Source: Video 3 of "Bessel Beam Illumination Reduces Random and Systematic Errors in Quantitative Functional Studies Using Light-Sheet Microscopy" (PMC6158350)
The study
The authors image the brain of living zebrafish larvae with a light-sheet microscope, using either a conventional Gaussian beam or a Bessel beam, and ask how the type of illumination affects calcium recordings from neurons.

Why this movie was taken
It is a step in their method for mapping unstable fluorescence. It shows one transverse plane of a 5 dpf Tg(elavl3:H2B-GCaMP6s) larva, with the calcium sensor in the nuclei of neurons, lit by a Gaussian beam. The methods say the anaesthetic tricaine (160 mg/l) was added for this analysis to suppress neuronal activity. This is not raw fluorescence: each frame is the standard deviation of 5 consecutive raw frames (44 Hz, so about 0.11 s per frame if played without further downsampling). Brighter pixels varied more in that window; the exact colour scale is not stated. The light sheet travels along the horizontal axis; the side it enters from is not stated for this movie. Single panel, no clock or scale bar.

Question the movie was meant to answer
Where in the plane does fluorescence vary over short times, and how is that variation arranged in space and time?

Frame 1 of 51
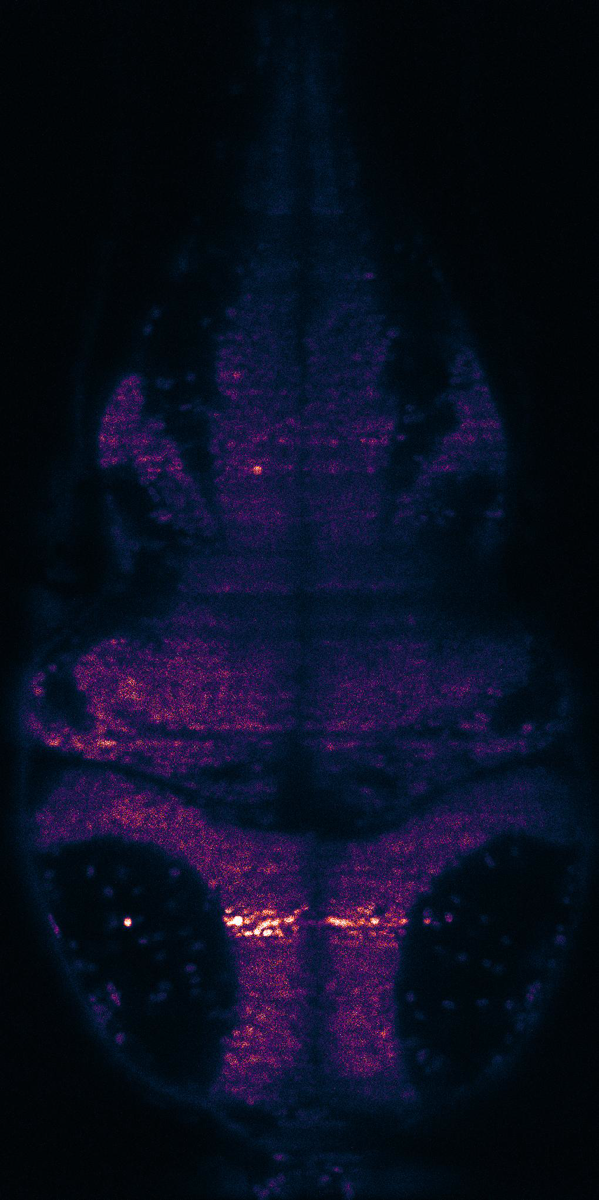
This is the brain of a 5-day-old zebrafish larva, with the hindbrain tapering toward the spinal cord, the cerebellum ahead of it, and then the paired optic tecta. Tectal cell bodies pack the periventricular layer on both sides of the midline, while the rounded neuropils hold mostly dendrites and axons, so only scattered nuclei carry sensor there. When a neuron fires, calcium enters and spreads to the nucleus, where H2B-GCaMP6s brightens; a related nuclear sensor took about 2 s to fall by half (PMC4244806). Tricaine is thought to block voltage-gated sodium channels, but at a similar dose in this line it silenced mainly the forebrain, with only mild effects in the midbrain and hindbrain (PMC11458748). Firing therefore cannot be assumed absent, and the movie asks what makes fluorescence vary within about 0.1 s.

Most of the brain is steady: the cell-rich tissue shows a low, grainy variation, probably mainly photon noise scaling with sensor brightness. The main exception is a narrow row of periventricular nuclei varying strongly in both tecta, in line with one isolated neuropil nucleus and weaker ones opposite. One hindbrain nucleus also varies, with a faint row through it. The tectal row follows the light path rather than any cell layer, and the change is fast for nuclear calcium, so these neurons are probably receiving fluctuating illumination. Blood cells crossing the sheet upstream could deflect it; one frame cannot exclude synchronous firing.

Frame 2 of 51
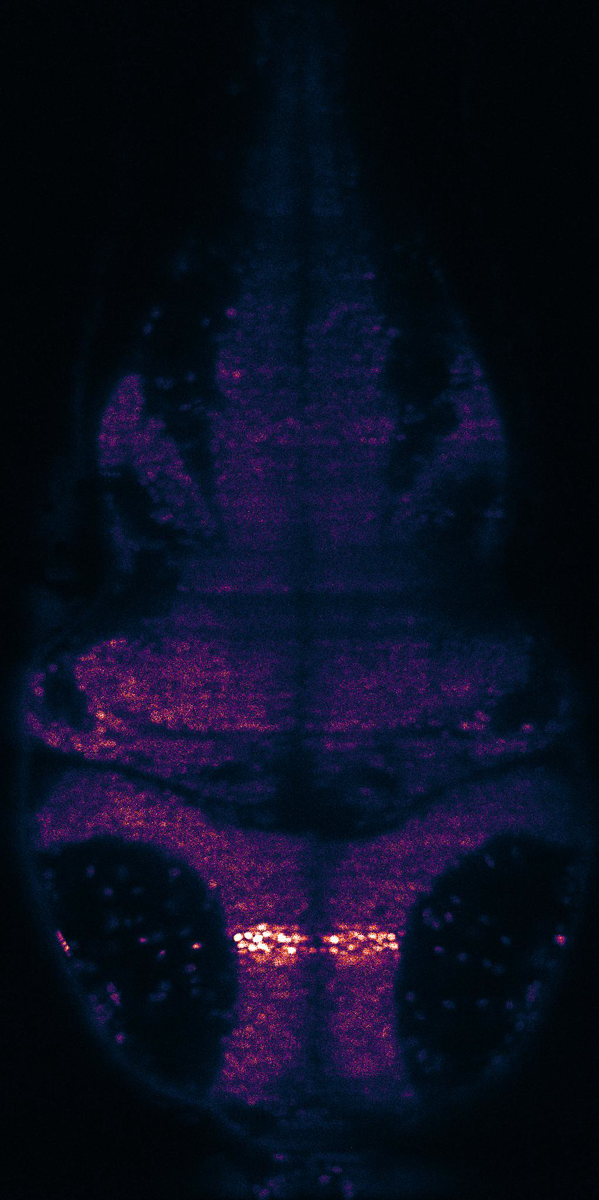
The disturbance has moved about two nuclear diameters toward the head: most tectal nuclei that varied strongly in the last window are back near the background, and a fresh set just rostral to them now varies in both tecta. The neurons have not moved; a different row is affected. In the same line, a new set of neuropil nuclei varies, as do a short string of dots along the outer margin of one tectum and a single cell at the opposite margin.

This weakens the residual-firing explanation. A wave of spikes would have to recruit both hemispheres, scattered neuropil cells and the lateral rims together along a straight line. Fluctuating illumination fits better, and the reach to both margins places its source at or beyond the brain's edge on the entry side. A blood cell carried rostrally in a superficial vessel is a good candidate, and the string of dots could be its track, though one window cannot show that. If nuclei are about 5 µm wide and this is one object, it travels at roughly 100 µm/s, plausible for small-vessel flow.

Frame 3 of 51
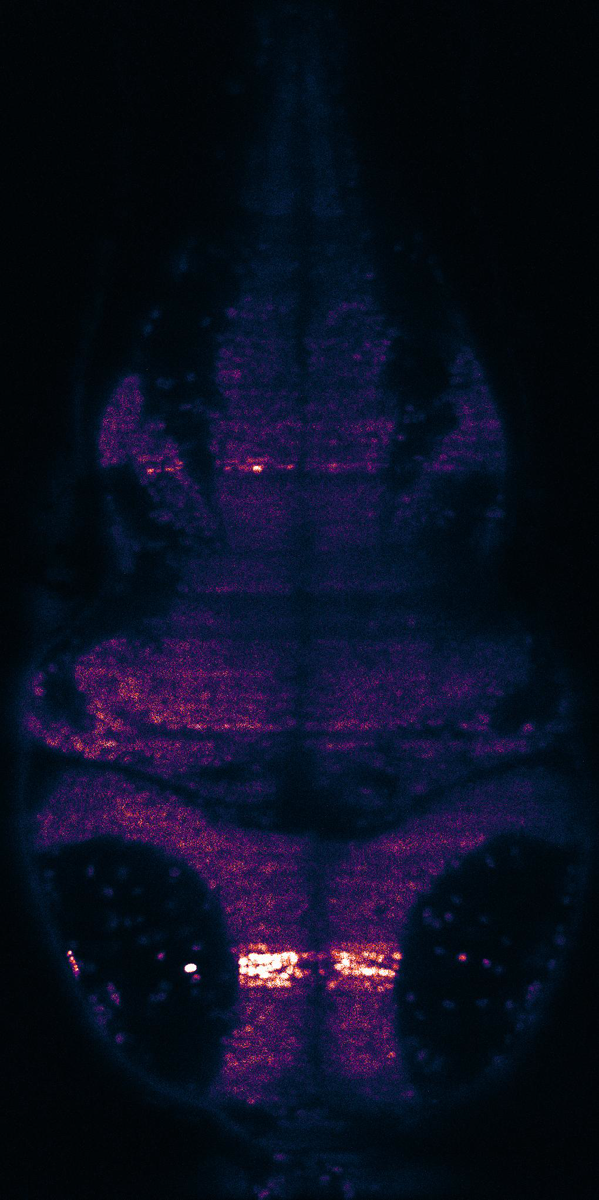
The disturbance has moved rostrally again by roughly two to three nuclear diameters, and more strongly. The tectal nuclei that varied before are quiet, and a slightly broader band of neighbours now varies in both tecta, along with one very strong neuropil nucleus. The string of dots at the tectal margin has moved with the band by about the same distance, so it is probably the scatterer itself, or a spot of light it focuses, rather than a row of fixed cells. The step resembles the last one, so one object such as a blood cell fits well. Variation is stronger in the tectum on that side, which may be nearer the light source, though better signal there could also explain it.

The line through one hindbrain nucleus, faint in the first window, has strengthened far from the tectum. It is only about one nucleus thick, strongest in one half but traceable across the midline, and it has stayed at the same level. Two unrelated brain regions disturbed in parallel lines further weaken spreading activity as the cause, and probably mean a second scatterer is disturbing the light elsewhere.

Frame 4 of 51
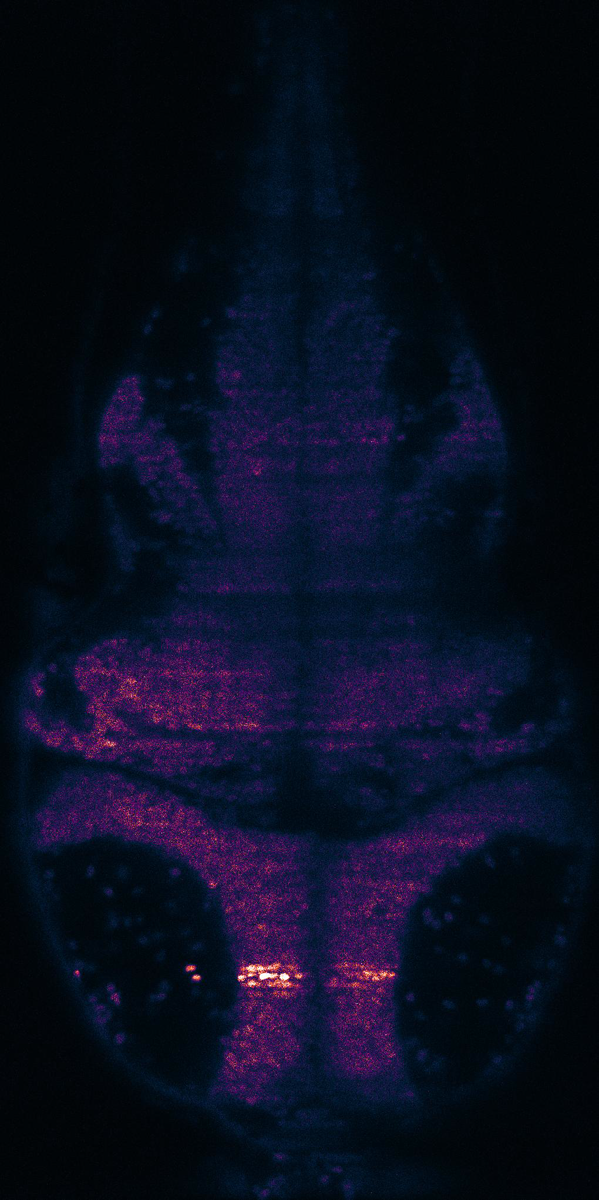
The disturbance has slowed and weakened. The affected tectal band moved rostrally by only about one to one and a half nuclear diameters and now overlaps the rows that varied before. In the neuropil, the nucleus that varied most has calmed while its slightly more rostral neighbour has picked up, the order expected if a shadow slides across fixed cells. My earlier "fairly steady speed" now looks wrong: if this is a blood cell, it is decelerating, perhaps between heartbeats. A slower scatterer would also change the light less within each window, which could explain the weaker signal, though it may instead be leaving the sheet.

The tectal variation has split into thin parallel rows continuing across the midline, possibly fringes of light bent by a small object. The hindbrain line has vanished without a displaced successor, so that scatterer probably crossed the sheet quickly. Its brevity alone cannot exclude firing, since a fast calcium rise followed by slow decay would also vary only briefly.

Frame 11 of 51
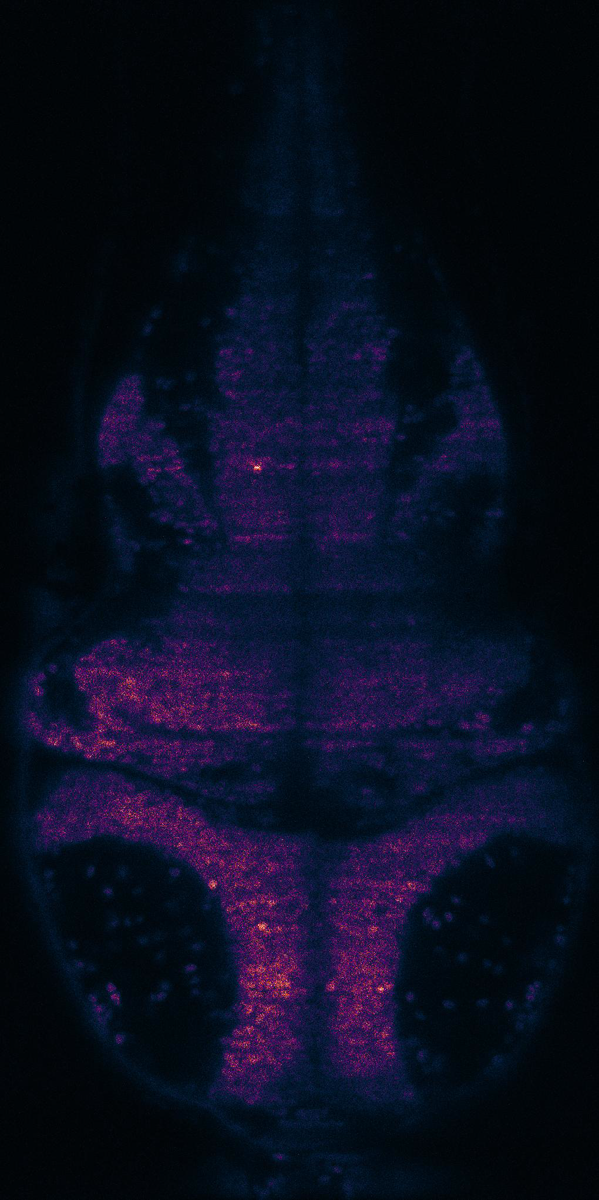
The tectum settles, then begins to vary again more diffusely. The disturbed band faded almost in place, and for roughly half a second afterwards the periventricular nuclei showed only background variation. The scatterer may have left the light or stopped: a motionless shadow would produce no variation here. I suggested a pause between heartbeats, but no strong pulse returned during this quiet spell, so departure now seems likelier unless tricaine has slowed the heart considerably.

Now periventricular nuclei in both tecta vary weakly over a broad stretch, in faint parallel rows, while most neuropil nuclei stay calm. The nuclei remain in register with earlier windows, so tissue movement is unlikely; a weaker, wider or more distant disturbance of the light fits better.

One hindbrain nucleus varies repeatedly without shifting, with gaps in between. It may be an unusually bright cell exaggerating small changes in light. The row through it strengthens and weakens along with it, on both sides of the midline, which favours changing light over firing.

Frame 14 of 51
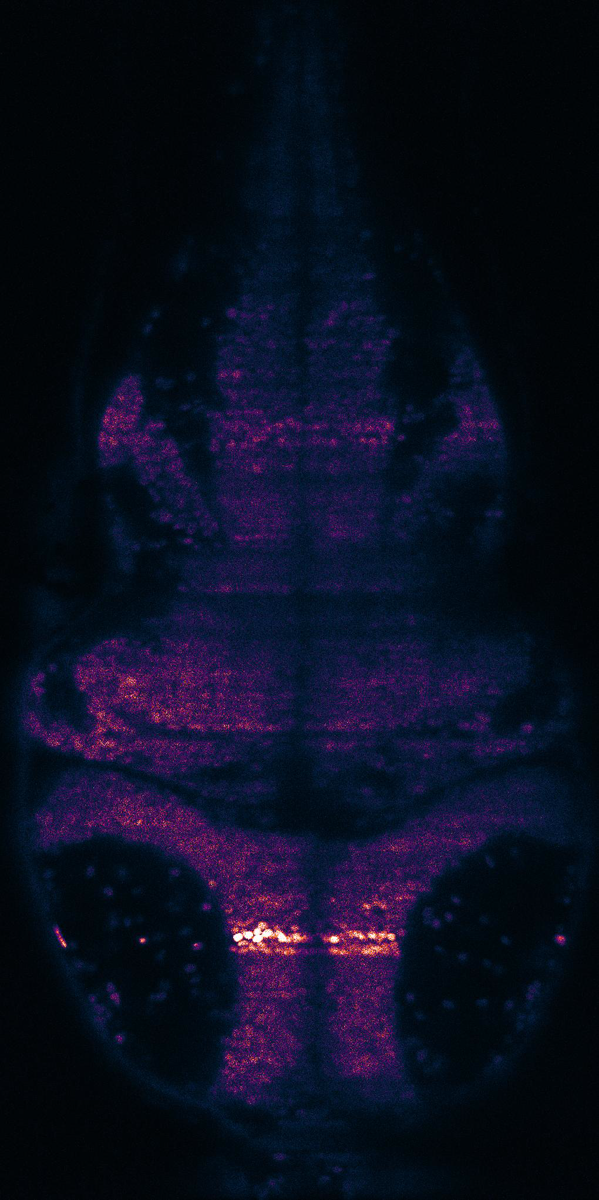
A strong light disturbance has returned to the tecta and again travels toward the head. First, the diffuse variation swept about five nuclear diameters to the rostral periventricular cells within one window and was gone in the next, as if a faint, wide shadow crossed the tecta several times faster than the bands do. Then a compact band of nuclei began varying together in both tecta. Within one window this band moved rostrally by about two nuclear diameters and strengthened. A neuropil nucleus that varied strongly has calmed, while nuclei along the new line now vary, as do a string of dots at one outer tectal margin and a single cell at the other. This repeats the earlier pattern and fits another blood cell crossing the light path.

The band now has a strong row and a weaker one just rostral to it, separated by quieter tissue. These could be diffraction fringes or opposite edges of one shadow.

In the hindbrain, the repeatedly varying nucleus has quietened, and a faint row slightly caudal to it spans both halves, probably a separate disturbance of the light.

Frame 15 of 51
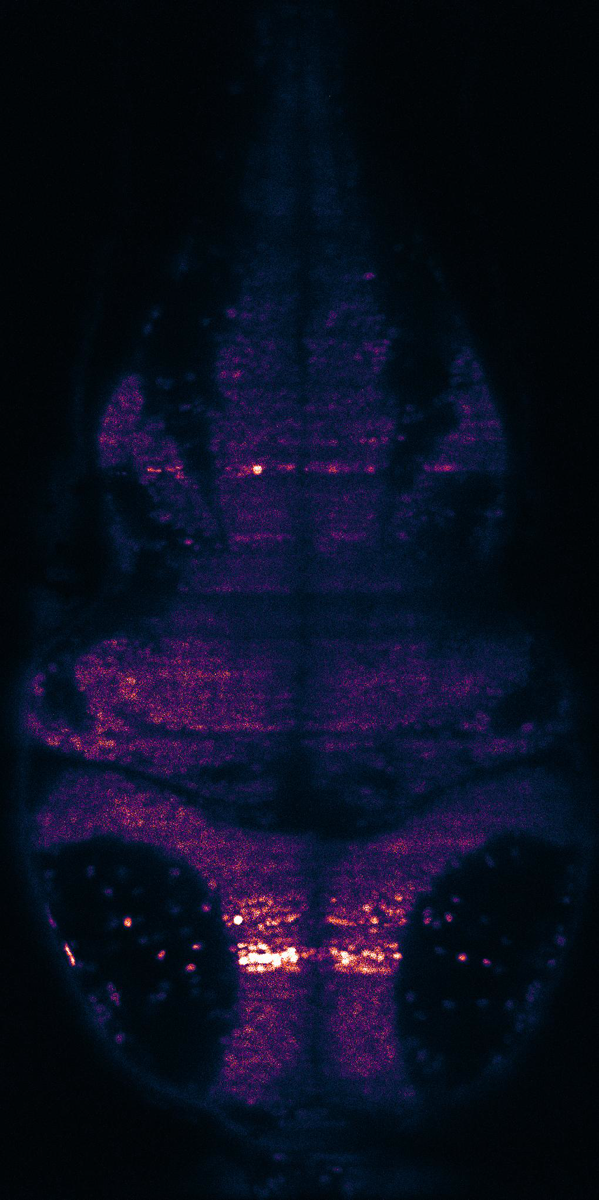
The light disturbance keeps sweeping toward the head, and a second one now follows it through the tecta. The strongly varying periventricular band has moved rostrally by about two nuclear diameters, matching the previous step, and broadened, with weaker rows on both flanks and a few midline cells joining in. Neuropil nuclei along its new path vary in turn, and the string of dots at the outer tectal margin shifts with it, as expected if one moving object shadows fixed neurons.

About four nuclear diameters caudal to it, where variation was faint before, both tecta now vary in a looser band with one very strong nucleus. Neuropil nuclei level with this band vary too, and a second, fainter string of dots lies level with it at the same margin. Two strings and two bands together mean two objects, which favours fresh arrivals over one stalled cell restarting; blood cells are the likely identity.

In the hindbrain, a thin row spans both halves through a strongly varying nucleus, the one that varied repeatedly. Its shared timing with the row favours a bright nucleus exaggerating light changes, without excluding firing.

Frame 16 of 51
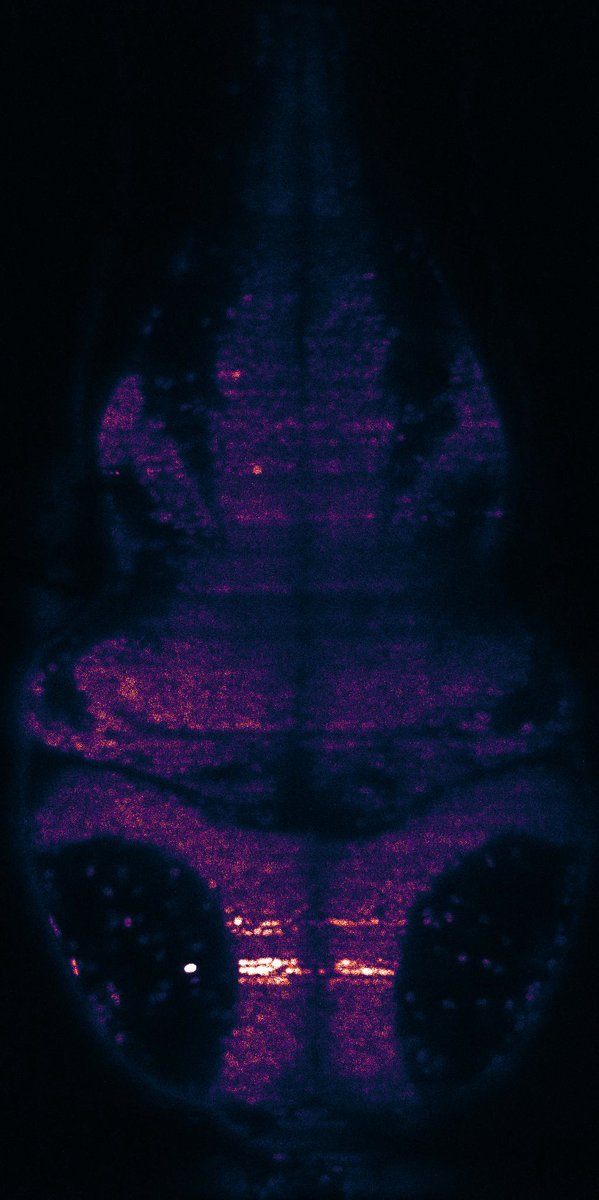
Both light disturbances in the tecta are still heading toward the head, but they have slowed together. The leading band advanced only about one to one and a half nuclear diameters, and the trailing one roughly one, so the gap between them is nearly unchanged. The two strings of dots at the tectal margin remain level with them, and the leading one has shortened. That is what two blood cells carried by the same decelerating flow would do, which makes a pulse-driven slowdown more credible than my frame 11 note allowed.

Each band has also sharpened into thin parallel rows of nuclei continuing across the midline. Slower movement would smear a fringe pattern less within one window, so this favours diffraction fringes over opposite shadow edges, though the spacing of nuclei may contribute. One neuropil nucleus in line with the leading band now varies intensely, while its more caudal neighbours have calmed.

In the hindbrain, the strongly varying nucleus and its row faded together, further favouring changing light over firing.

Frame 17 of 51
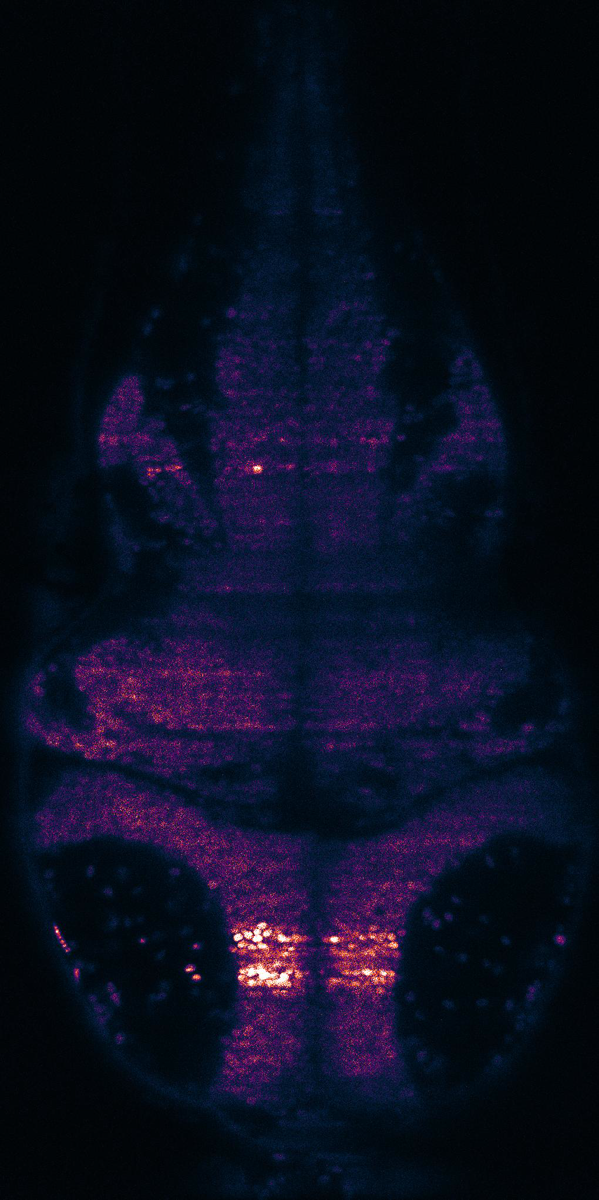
The two light disturbances in the tecta no longer move in step. The leading band crept rostrally by less than one nuclear diameter, while the trailing one advanced about one and a half and strengthened, narrowing the gap. The strings of dots at the tectal margin agree: the leading one is short, while the trailing one has lengthened. So the trailing object has sped up again while the leader barely did. A single decelerating flow is therefore not enough: the leader may be in a narrower stretch, or turning out of the imaged plane, though shifting fringes could also mimic unequal speeds.

In the trailing band whole rounded periventricular nuclei now vary, where thin rows dominated before, perhaps because faster motion sweeps the pattern across entire nuclei within one window. The intense neuropil nucleus has calmed as its slightly more rostral neighbour picks up.

In the hindbrain, the recurring nucleus varies strongly again, together with lateral cells in its line, which further favours changing light over firing.

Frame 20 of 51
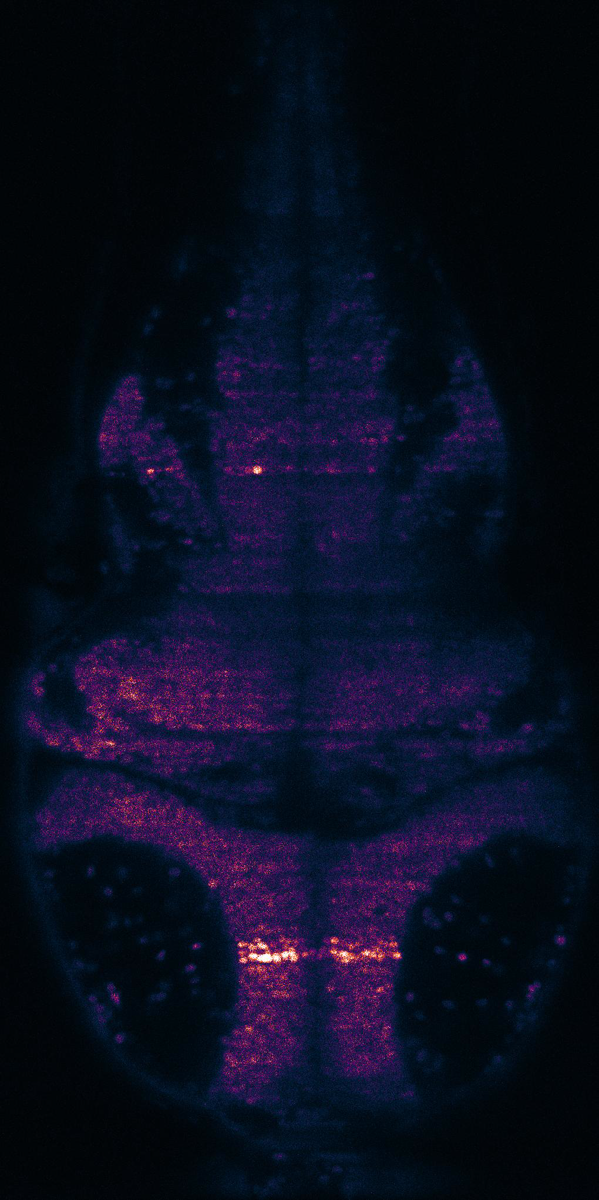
Blood cells are probably passing the edge of the brain one after another, each casting a moving light disturbance across both tecta. The leading band vanished. Its follower advanced about two nuclear diameters in each of two windows and then vanished from nearly the same level. A third band appeared behind and now dominates, in line with a neuropil nucleus in the opposite tectum. Two objects fading at the same place, the second while still moving well, suggest that the vessel leaves the light or the imaged plane there. That does not exclude a pulse behind the slowdown the two bands shared earlier.

The string of dots at the outer tectal margin moved rostrally level with the second band, shortened as it neared that place, and disappeared with it. This fits one small object caught in successive raw exposures, although a bright spot of deflected light tracking along the rim could look similar. The third band shows no such string, so its carrier probably lies outside the imaged plane even though the light it disturbs crosses the same neurons.

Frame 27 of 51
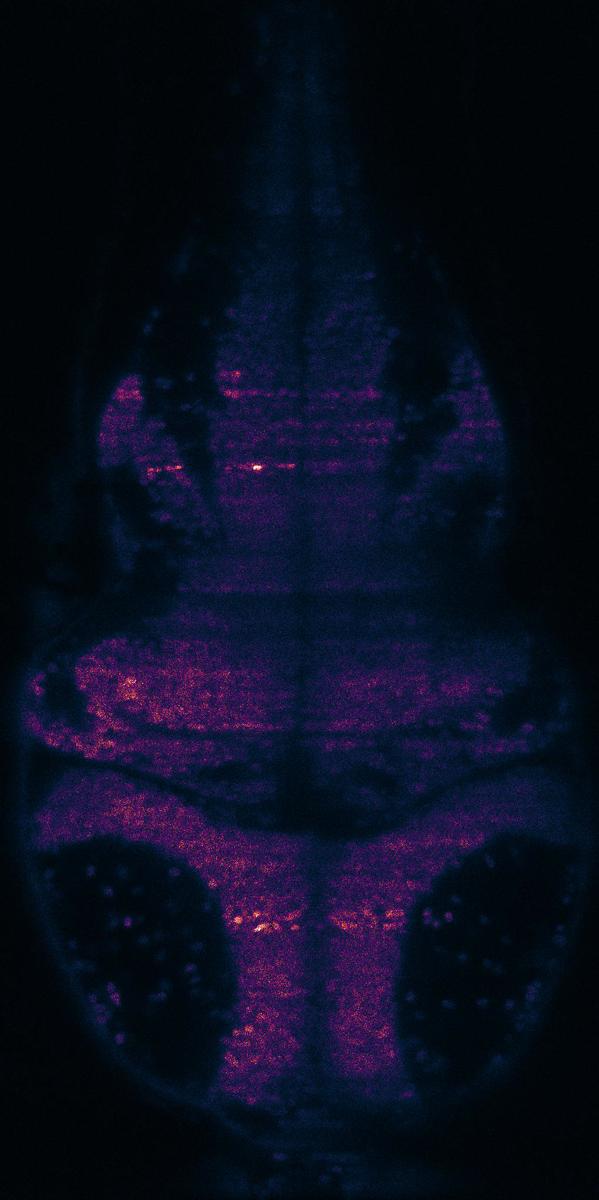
The brain probably received one disturbance of its light after another, with a quiet gap between them. The third tectal band advanced rostrally by about one and a half nuclear diameters twice, then less than one as it faded. Slowing during fading recurs, but cannot separate a vessel bend from a scatterer leaving the light. One neuropil nucleus stayed put and varied intensely while the band's rows passed its level, then calmed, as expected if a moving shadow crosses a fixed cell.

The tecta then fell back to background variation before a weaker fourth band appeared farther caudally and moved rostrally by over one nuclear diameter. Repeated starts behind the last band favour a succession of blood cells over one stalled cell.

In the hindbrain, a thin row briefly varied rostral to the recurring nucleus, together with a short string of dots lateral to the brain, possibly another moving scatterer. The recurring nucleus now varies with its whole row, favouring changing light, although firing remains possible.

